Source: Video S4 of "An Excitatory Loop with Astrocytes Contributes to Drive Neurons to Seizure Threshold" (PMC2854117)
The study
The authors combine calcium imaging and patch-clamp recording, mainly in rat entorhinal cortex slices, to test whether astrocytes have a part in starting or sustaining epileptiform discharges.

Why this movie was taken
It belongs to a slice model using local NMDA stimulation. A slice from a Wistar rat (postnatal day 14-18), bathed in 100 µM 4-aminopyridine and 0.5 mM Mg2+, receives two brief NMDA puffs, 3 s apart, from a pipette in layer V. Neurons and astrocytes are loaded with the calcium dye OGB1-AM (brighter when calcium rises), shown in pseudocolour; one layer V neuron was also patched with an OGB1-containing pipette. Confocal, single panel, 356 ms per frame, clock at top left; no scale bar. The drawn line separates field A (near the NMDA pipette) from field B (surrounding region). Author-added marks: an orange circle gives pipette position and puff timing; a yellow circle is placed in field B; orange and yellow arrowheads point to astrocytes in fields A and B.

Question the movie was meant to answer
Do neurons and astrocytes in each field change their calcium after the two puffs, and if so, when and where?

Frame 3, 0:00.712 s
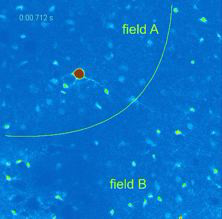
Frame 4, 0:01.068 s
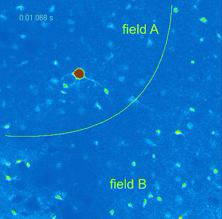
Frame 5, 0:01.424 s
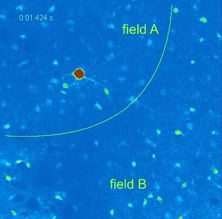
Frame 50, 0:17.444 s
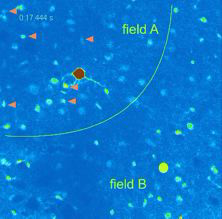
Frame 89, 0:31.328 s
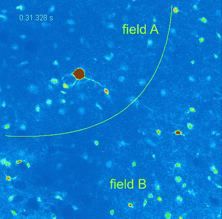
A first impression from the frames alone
Field B astrocytes begin to rise during the neuronal sag, just before the second neuronal step and the tonic plateau. Seen: broad field B neurons step up by frame 50 (17.4 s) and are dimmer at frame 52 (18.2 s). In frame 52 the brightest field B astrocyte, its compact neighbour and an astrocyte at the far edge are already above their frame 50 level. By frame 59 neurons and astrocytes are both high. My notes time the second shared neuronal step at 18.5-18.9 s, so the first astrocytes seem to lead that step by one or two frames. Inference: recruitment could have two stages, in which a first neuronal volley triggers astrocyte store release and astrocyte output or extracellular potassium changes then support the plateau. Delayed store release after the first volley, with independent neuronal re-ignition, fits equally well. The summary's statement that field B astrocytes follow neurons hides this order.

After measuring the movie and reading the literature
A few astrocytes brighten between two seizure-onset volleys
In one recording, three of ten measured astrocytes in the outer region of a brain slice clearly started to brighten about one second after the neurons' first shared volley and about half a second before their second, longer one, most simply as a delayed response to the first volley, although the cause was not tested.

What could not be tested comes first: no file here blocks field B astrocytes, repeats the trial or marks cell type, so cause is untested. The early rise was not repeated in the one other discharge that could show it: in Video S1, 0 of 8 measured astrocytes rise before the second volley.

What is seen is narrower than the reader's title. When the discharge reaches the outer field, its neurons step up part-way through frame 48, dim in 5 of 5 measured cells between frames 50 and 52, then step up again at frames 53-54 into the plateau. Three of ten hand-picked field B astrocytes are clearly raised over frames 51-52 (z 3.4 to 5.1). They include two of the three the reader named. The third, the brightest, is not secure (z 0.8). Frame 51 alone is modest in two of the three cells, and a looser threshold would count six of ten.

The sag is not neuronally silent. Neuropil bumps up in frame 51 over most of the lower image, and the published recording of the patched field A neuron shows a short burst about 1.1 s after the first volley and plateau onset at about 1.9 s. The movie has similar spacing, although the alignment is inferred.

The simplest explanation is a delayed response to the first volley, with latencies that straddle the second step (inference, about 0.70). The delay is about 1.1-1.3 s. In Video S1 one of eight astrocytes jumped about 1.26 s after a lone volley, with no re-ignition. The other seven gave no clear jump, and the paper finds few astrocytes respond to interictal events, so one volley usually does not suffice. This one is longer and primed. Video S3 is an imperfect negative control: field B neurons stay flat, but astrocyte traces show brief excursions of z 4-6.

Astrocyte support of the plateau has no direct evidence here. BAPTA in a field B sector reduced and slowed astrocyte calcium without stopping invasion, but was partial and did not address the second step. MPEP/PPADS in field B barely affected astrocytes and is no test.

The paper plots the ingredients (Figs 4D2, 5A, S5) and proposes a secondary loop. What is left as new is a sub-second order in three cells. It is a caution: astrocytes that precede a plateau may still follow the volley before it. Faster imaging of repeated trials, with field B astrocyte calcium fully blocked, would decide.

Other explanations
1. Astrocyte output (or potassium handling) helps ignite the second step and plateau. FOR: 3 of 10 precede step 2 by about 0.4-0.9 s; the paper's loop allows secondary astrocyte activation to sustain the discharge. AGAINST: only a minority leads; a neuronal burst occurs before step 2; 0 of 8 S1 astrocytes lead; partial BAPTA did not stop invasion. About 0.10.
2. Early cells respond to the small burst at about 17.9 s rather than to step 1. FOR: bump and onsets share frame 51; in S1 the lone volley left 7 of 8 astrocytes without a clear jump. AGAINST: the compact neighbour, sampled about 0.1 s after the burst, is already at 27% of peak, fast for a store response; but its frame 51 value alone is only z 2.7. About 0.08.
3. Some early cells are small neurons, other glia or neuropil overlap. FOR: no marker; the far-edge cell lies in bright neuropil. AGAINST: the clear cells lack a step 1 like that of neurons and decay slowly. About 0.07.
4. Noise, scan order, compression or post hoc choice of contrast. FOR: single-frame z values are modest in two of three cells; Video S3 shows brief excursions of z 4-6. AGAINST: sustained rise, null comparison and box-size check. About 0.05.

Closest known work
Nearest: PMC2854117 (source, opened). Same experiment, same neuron-then-astrocyte order and a proposed secondary loop. Left as new: only that 3 of 10 field B astrocytes fall between the two neuronal steps, in one event. PMC4751973 (passages opened): same NMDA/4-AP model; focal astrocytes rise after direct neuronal activation and before discharge onset in peri-focal neurons; differs because it concerns the focus and a delay of many seconds. PMC3352897 (passages opened): astrocyte CB1 block reduced maintenance but not initiation of 4-AP discharges; no onset timing found. PMC7762235 (passages opened): electrical neuron-astrocyte timing in 4-AP slices. PMC12295800 (abstract only): interneuron firing, depolarisation block and potassium rise at ictal onset. PMC3467689 (abstract only): model of neuron-astrocyte interaction in focal seizures.

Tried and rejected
Duplicate or spliced frames. Line-scan skew as the cause of the lead, rejected by timing events band by band. Box-size dependence. Neuronal silence in the sag, rejected by the frame 51 bump and the patch inset. A secure lead for the brightest astrocyte, not upheld. The looser count of 6 of 10 by frame 52, not adopted. Automatic segmentation, not used for final counts because some objects are field A cells, neuropil, marks or saturated pixels. Repeat in S1, not upheld. MPEP/PPADS in field B as a test, dropped because astrocytes were barely affected. S2 was not measured cell by cell.

